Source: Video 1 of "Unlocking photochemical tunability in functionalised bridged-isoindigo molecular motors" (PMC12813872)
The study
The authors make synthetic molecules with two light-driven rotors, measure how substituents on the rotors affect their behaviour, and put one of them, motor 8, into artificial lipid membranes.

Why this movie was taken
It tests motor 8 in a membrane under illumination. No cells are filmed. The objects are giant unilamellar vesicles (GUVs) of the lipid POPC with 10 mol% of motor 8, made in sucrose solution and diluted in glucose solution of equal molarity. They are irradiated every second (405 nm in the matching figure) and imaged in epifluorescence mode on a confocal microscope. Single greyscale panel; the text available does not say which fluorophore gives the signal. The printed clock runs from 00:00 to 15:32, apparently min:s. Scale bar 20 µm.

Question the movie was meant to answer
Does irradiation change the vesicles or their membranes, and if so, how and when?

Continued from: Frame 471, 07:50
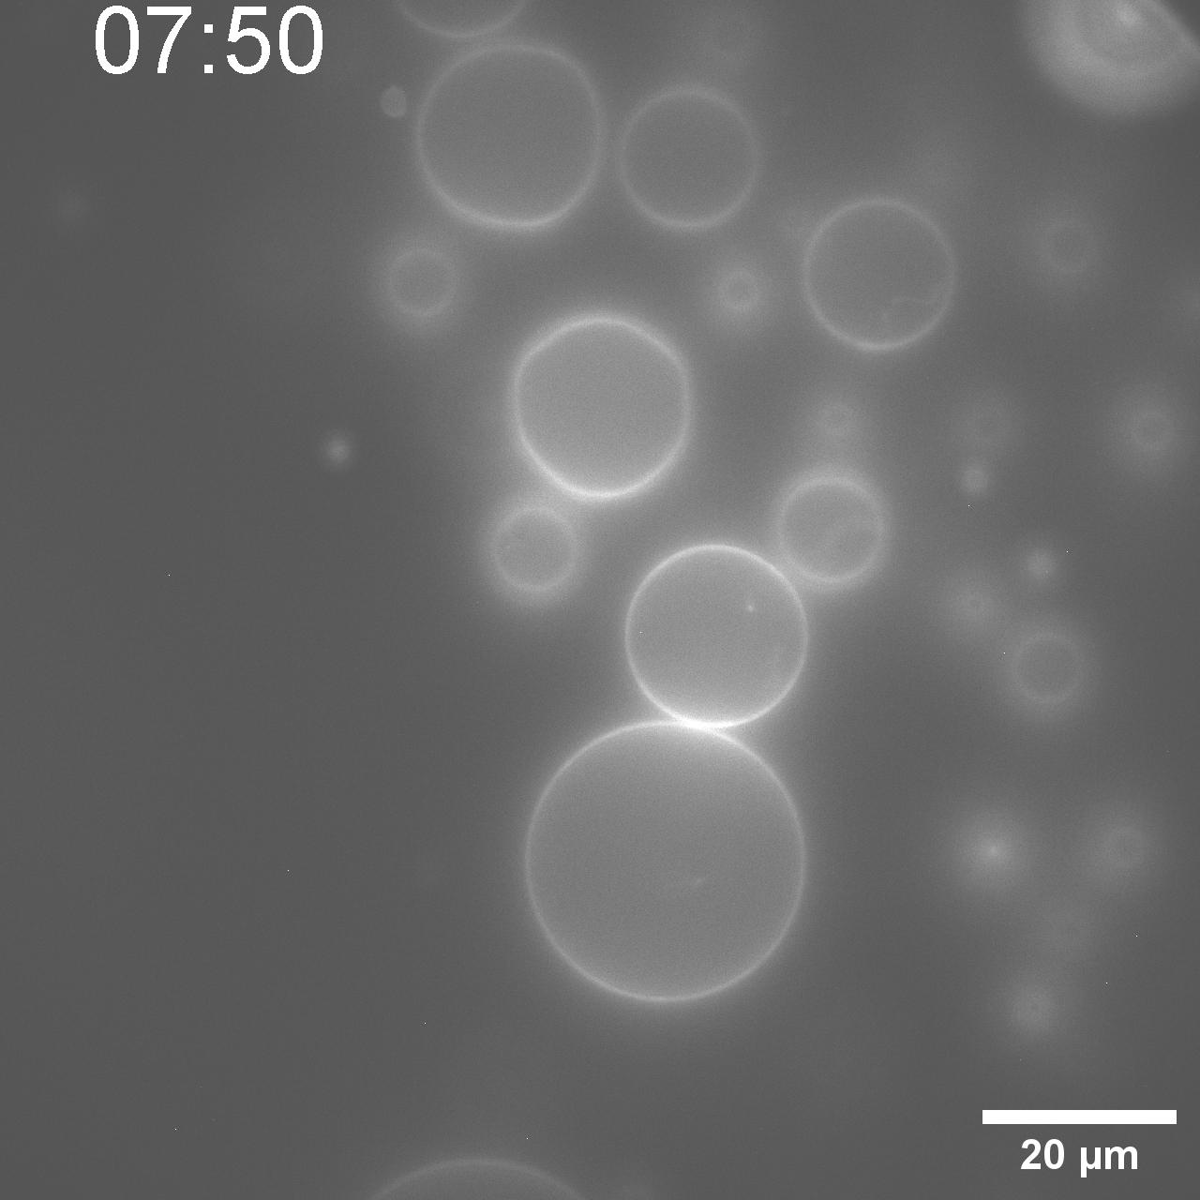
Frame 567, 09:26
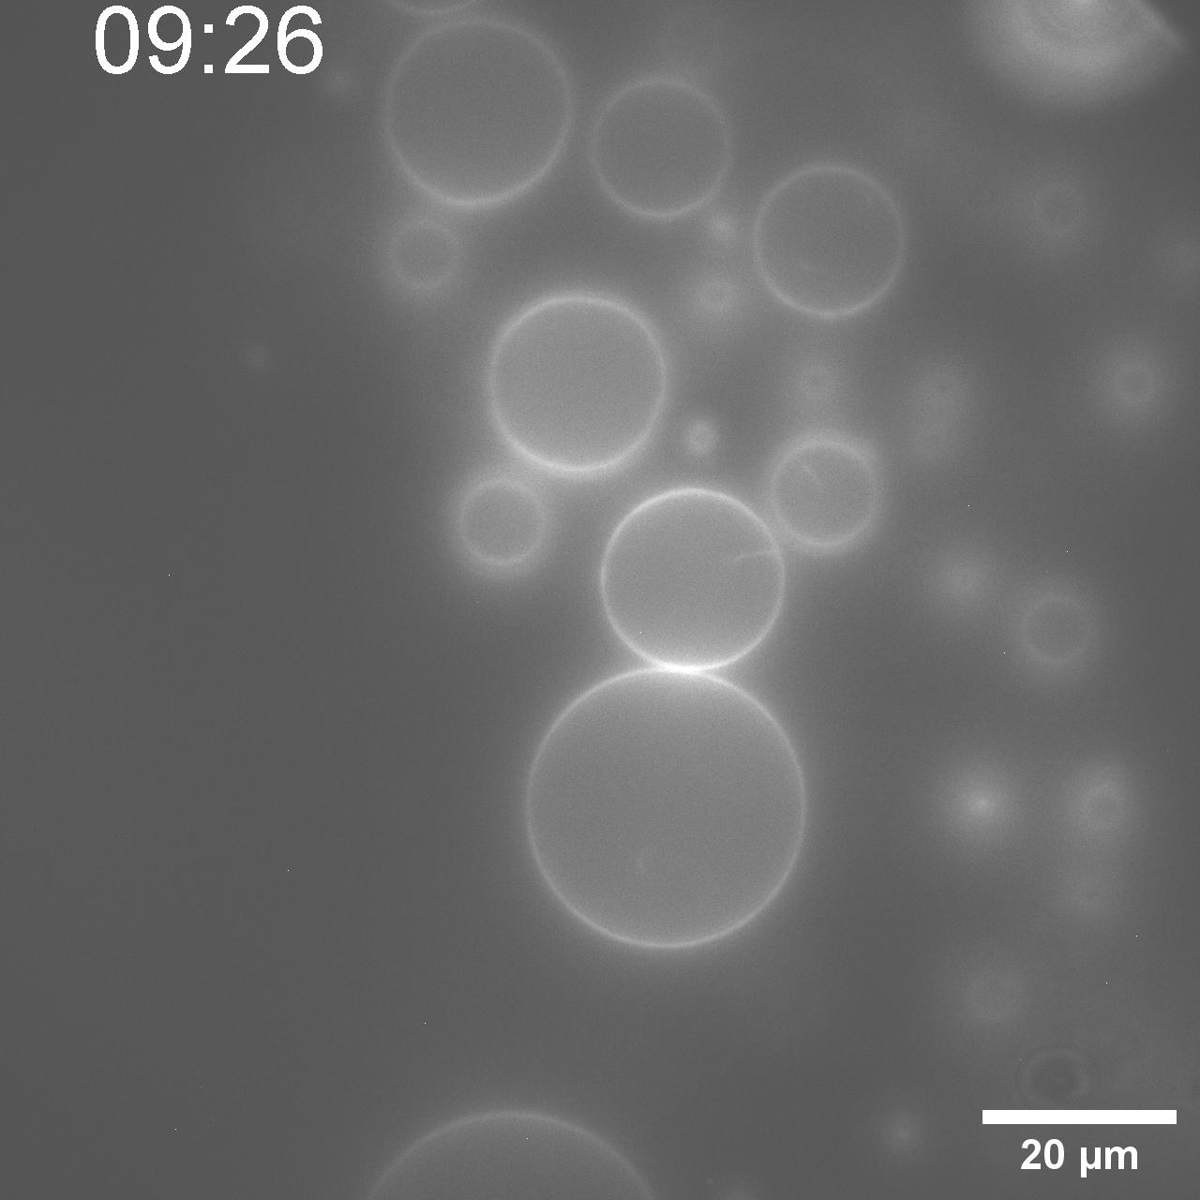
The tubules stay mobile and again appear joined to the membrane. In the lower bright vesicle the strand goes from a dot to a rod plus a dot, then a curl and a hook by 08:54. At 09:26 it is a thread about 5 µm long whose outer end meets the rim, as earlier strands did here and in the medium vesicle. This fits tubules continuous with the bilayer and projecting into the lumen, although projection overlap could look the same. The small right vesicle's tubule likewise bends and shortens in view, which fits thermal motion through focus rather than steady growth.

The lower bright membrane keeps loosening slightly, undulating by about 0.4% of its radius, while the medium vesicle remains taut and the upper two stay slackest. The largest vesicle's outline has crept up by about 0.1 µm since it tightened, a small change that would fit renewed sagging as area grows. None of the large membranes ruptures.

The lower pair drifts nearly 6 µm without fusing. The gap above it narrows from about 8 to 5.5 µm, so the group is still gathering, probably through weak flow or settling. Small vesicles pass nearby without a visible neck, giving no evidence of budding.

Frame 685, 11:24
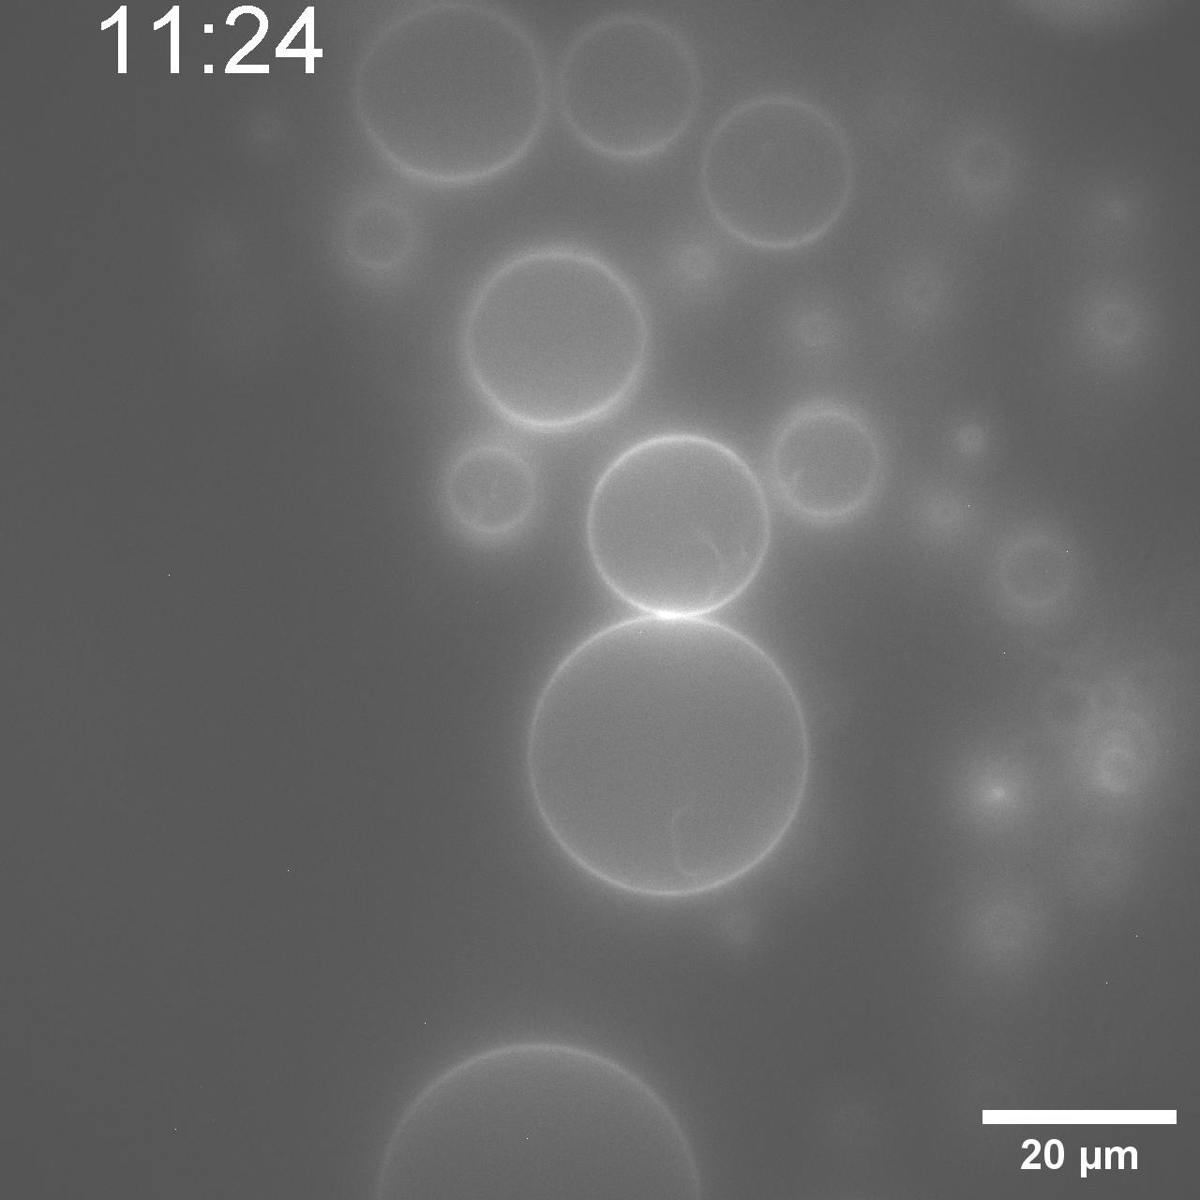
The membranes keep storing area in flexible tubules. The largest vesicle's tubule, only a faint dot or short streak at 09:26, extends into a wavy thread about 10-12 µm long by 10:24, shortens in view near 11:04, then ends as a hook near the contour. Its greatest visible length is no more than at 03:56, so bending through focus explains this better than elongation. The lower bright vesicle's strand changes from a rim-linked thread to a 10 µm arc, then dots, and finally at least two segments, possibly loops of one tubule. A strand recurs in the small vesicle to its left.

Their membranes differ in tension. The medium vesicle stays taut, undulating by only 0.25% of its radius; the lower bright and small right ones have loosened to about 0.5-0.6%. The upper bright and upper large vesicles, still without a visible tubule, undulate by about 1.3-1.5%. The largest vesicle has widened slowly to just over 28.5 µm. A slow gain in area would fit both the loosening and the widening, though motor action is only one possible cause.

The lower pair drifts about 5 µm in continued contact without flattening, so any adhesion is probably weak, and the two have not fused.

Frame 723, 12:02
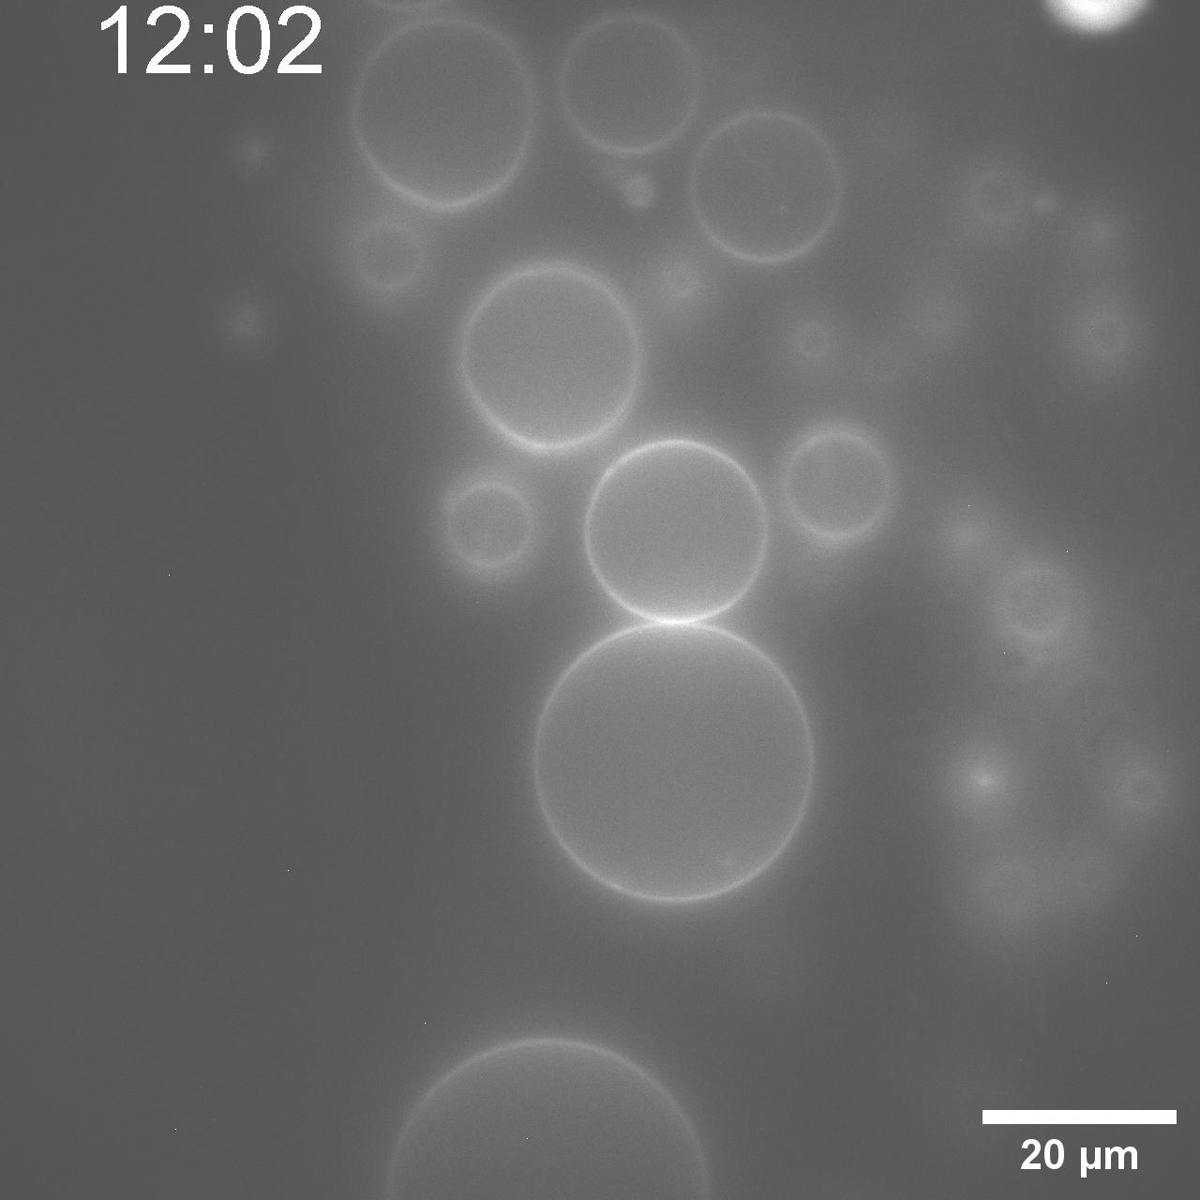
The upper large vesicle's membrane again shows enough slack to change shape. By 12:02 it is slightly elongated, about 18 by 19 µm, while the upper bright vesicle is also a little longer than wide, about 17.7 by 18.3 µm. The upper large one was round four seconds earlier, so reversible low-tension undulation still fits better than a stable deformation. Neither has shown a tubule, unlike the tauter largest and lower bright vesicles, which stay nearly round.

The tubules in those two mostly leave view: the largest vesicle's hook becomes a streak, a curve and then a faint dot, while the lower bright vesicle's strand vanishes, returns near the rim and vanishes again. This return shows that disappearance alone is not absorption into the membrane. The lower pair remains unfused.

A vesicle about 3 µm wide appears beside an upper vesicle at 11:44 and later separates from it; with no visible neck, drift is likelier than budding. A very bright body at the field edge had been a fluctuating glow, so it is probably a lipid-rich aggregate or multilamellar vesicle moving into view.

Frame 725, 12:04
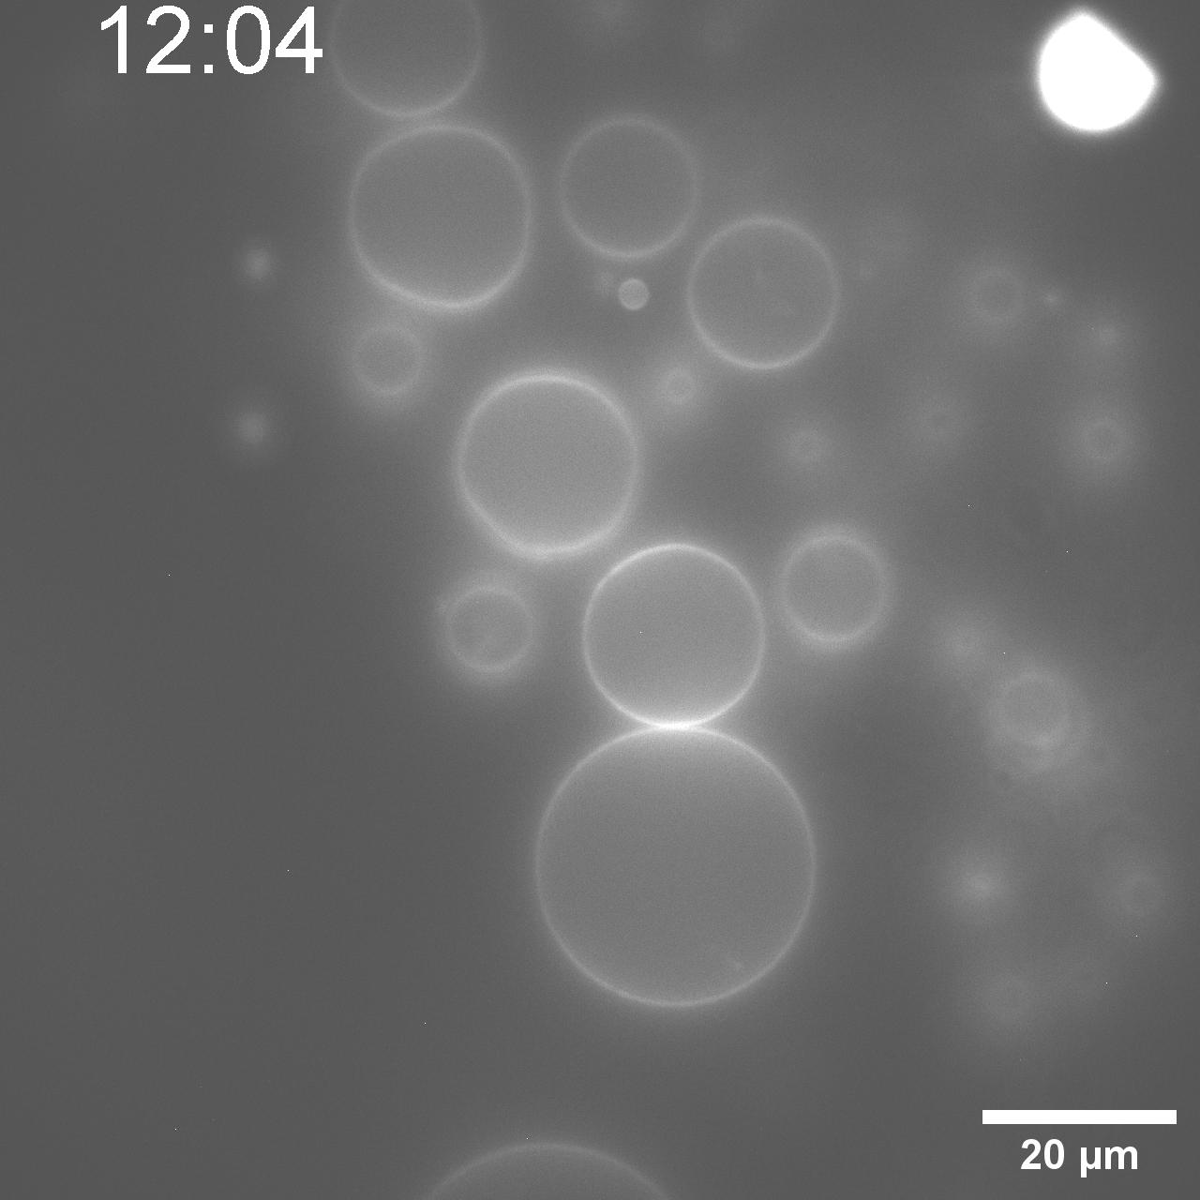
The upper bright vesicle's membrane is still slack enough to change shape within two seconds: its lower-left arc flattens between two gentle corners, while its width and height barely change. The large vesicle above it is less elongated than at 12:02 and also slightly faceted. These quick shifts again fit low-tension undulation. The whole group moves about 11 µm together with its spacing preserved, so this is almost certainly a stage move, not flow or motor-driven motion; the accompanying shear might have nudged the softer membranes.

The lower pair stays in contact and unfused, and both members remain round. A small vesicle about 3 µm wide sharpens, probably by coming into focus. Faint strands show in the medium vesicle and in the small one left of the lower bright vesicle.

The very bright body, now fully in view, is about 12 µm wide. Its straight side faces the corner of the field, so it is probably light clipped at the field edge rather than a facet, and it says little about what the body is. An aggregate rich in lipid, motor or both, or a multilamellar vesicle, would fit, and its saturated signal hides any internal structure.

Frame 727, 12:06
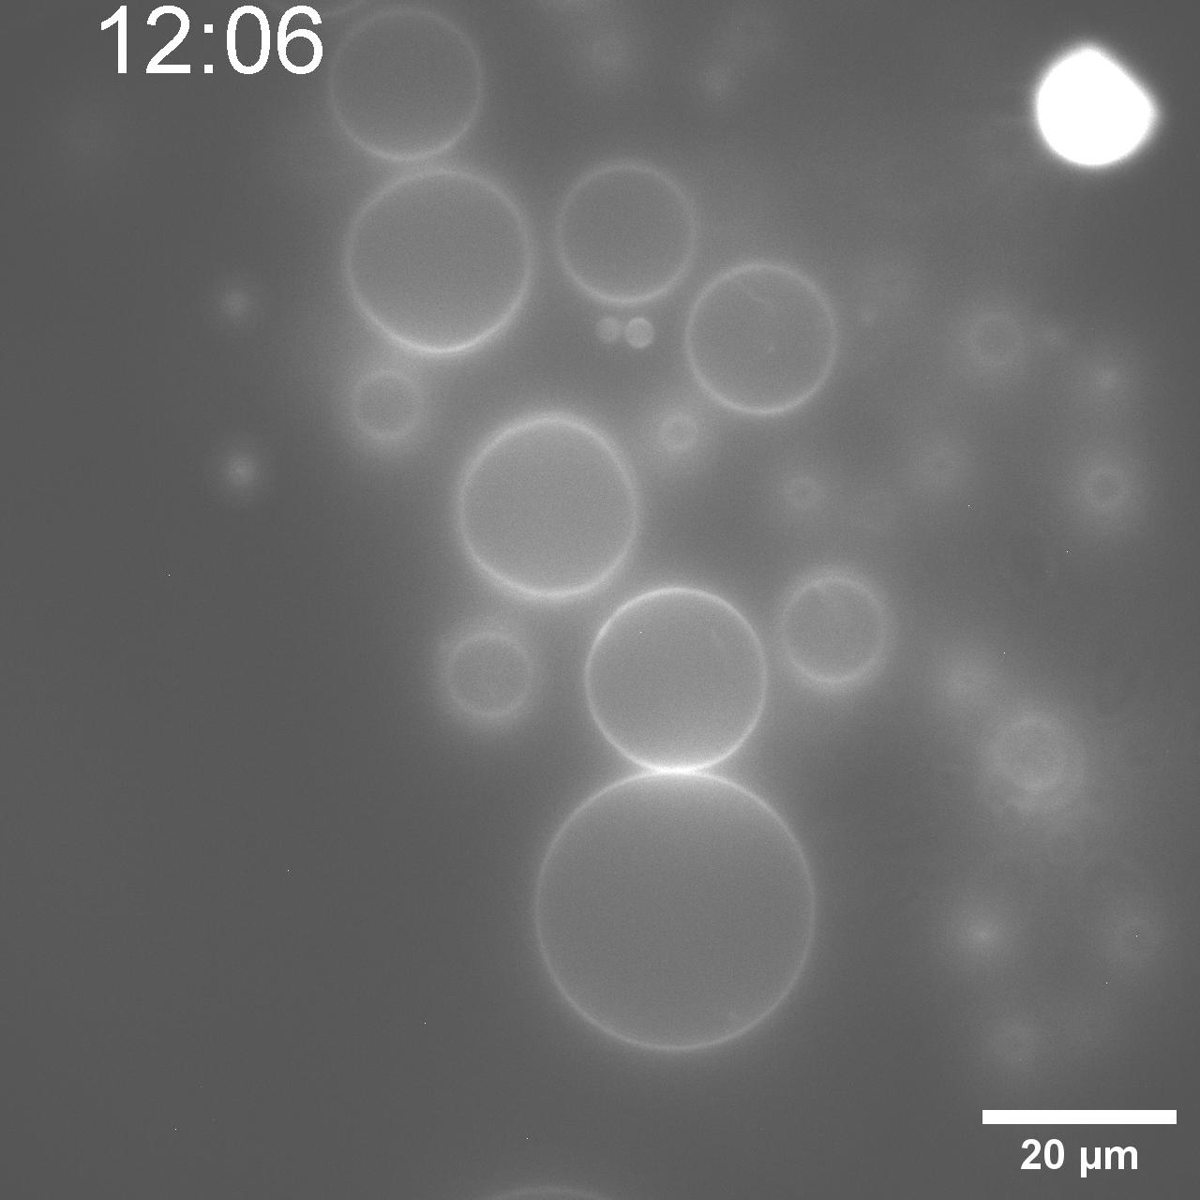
The upper bright vesicle's membrane has relaxed: the arc that was flattened at 12:04 is nearly round two seconds later, at almost unchanged width. The large vesicle above it has also lost its slight facets. Recovery this fast supports reversible bending of a low-tension bilayer, whether thermal or disturbed by motion of the sample, over a lasting light-driven deformation.

The larger vesicles shift together by another 4.5 µm or so, again consistent with a stage move. The very bright body shifts only about 3.5 µm, and several small vesicles also move differently, so these are probably drifting separately in the fluid. The bright body keeps its straight side toward the corner of the field, where clipped light can imitate a facet, so its stiffness cannot be judged.

A lipid tubule about 5 µm long comes into view in the medium vesicle, with a separate dot, while the strand in the small left vesicle fades. A second small vesicle sharpens beside the first; it was already faintly visible, so focus explains it better than fission. The lower pair remains unfused.

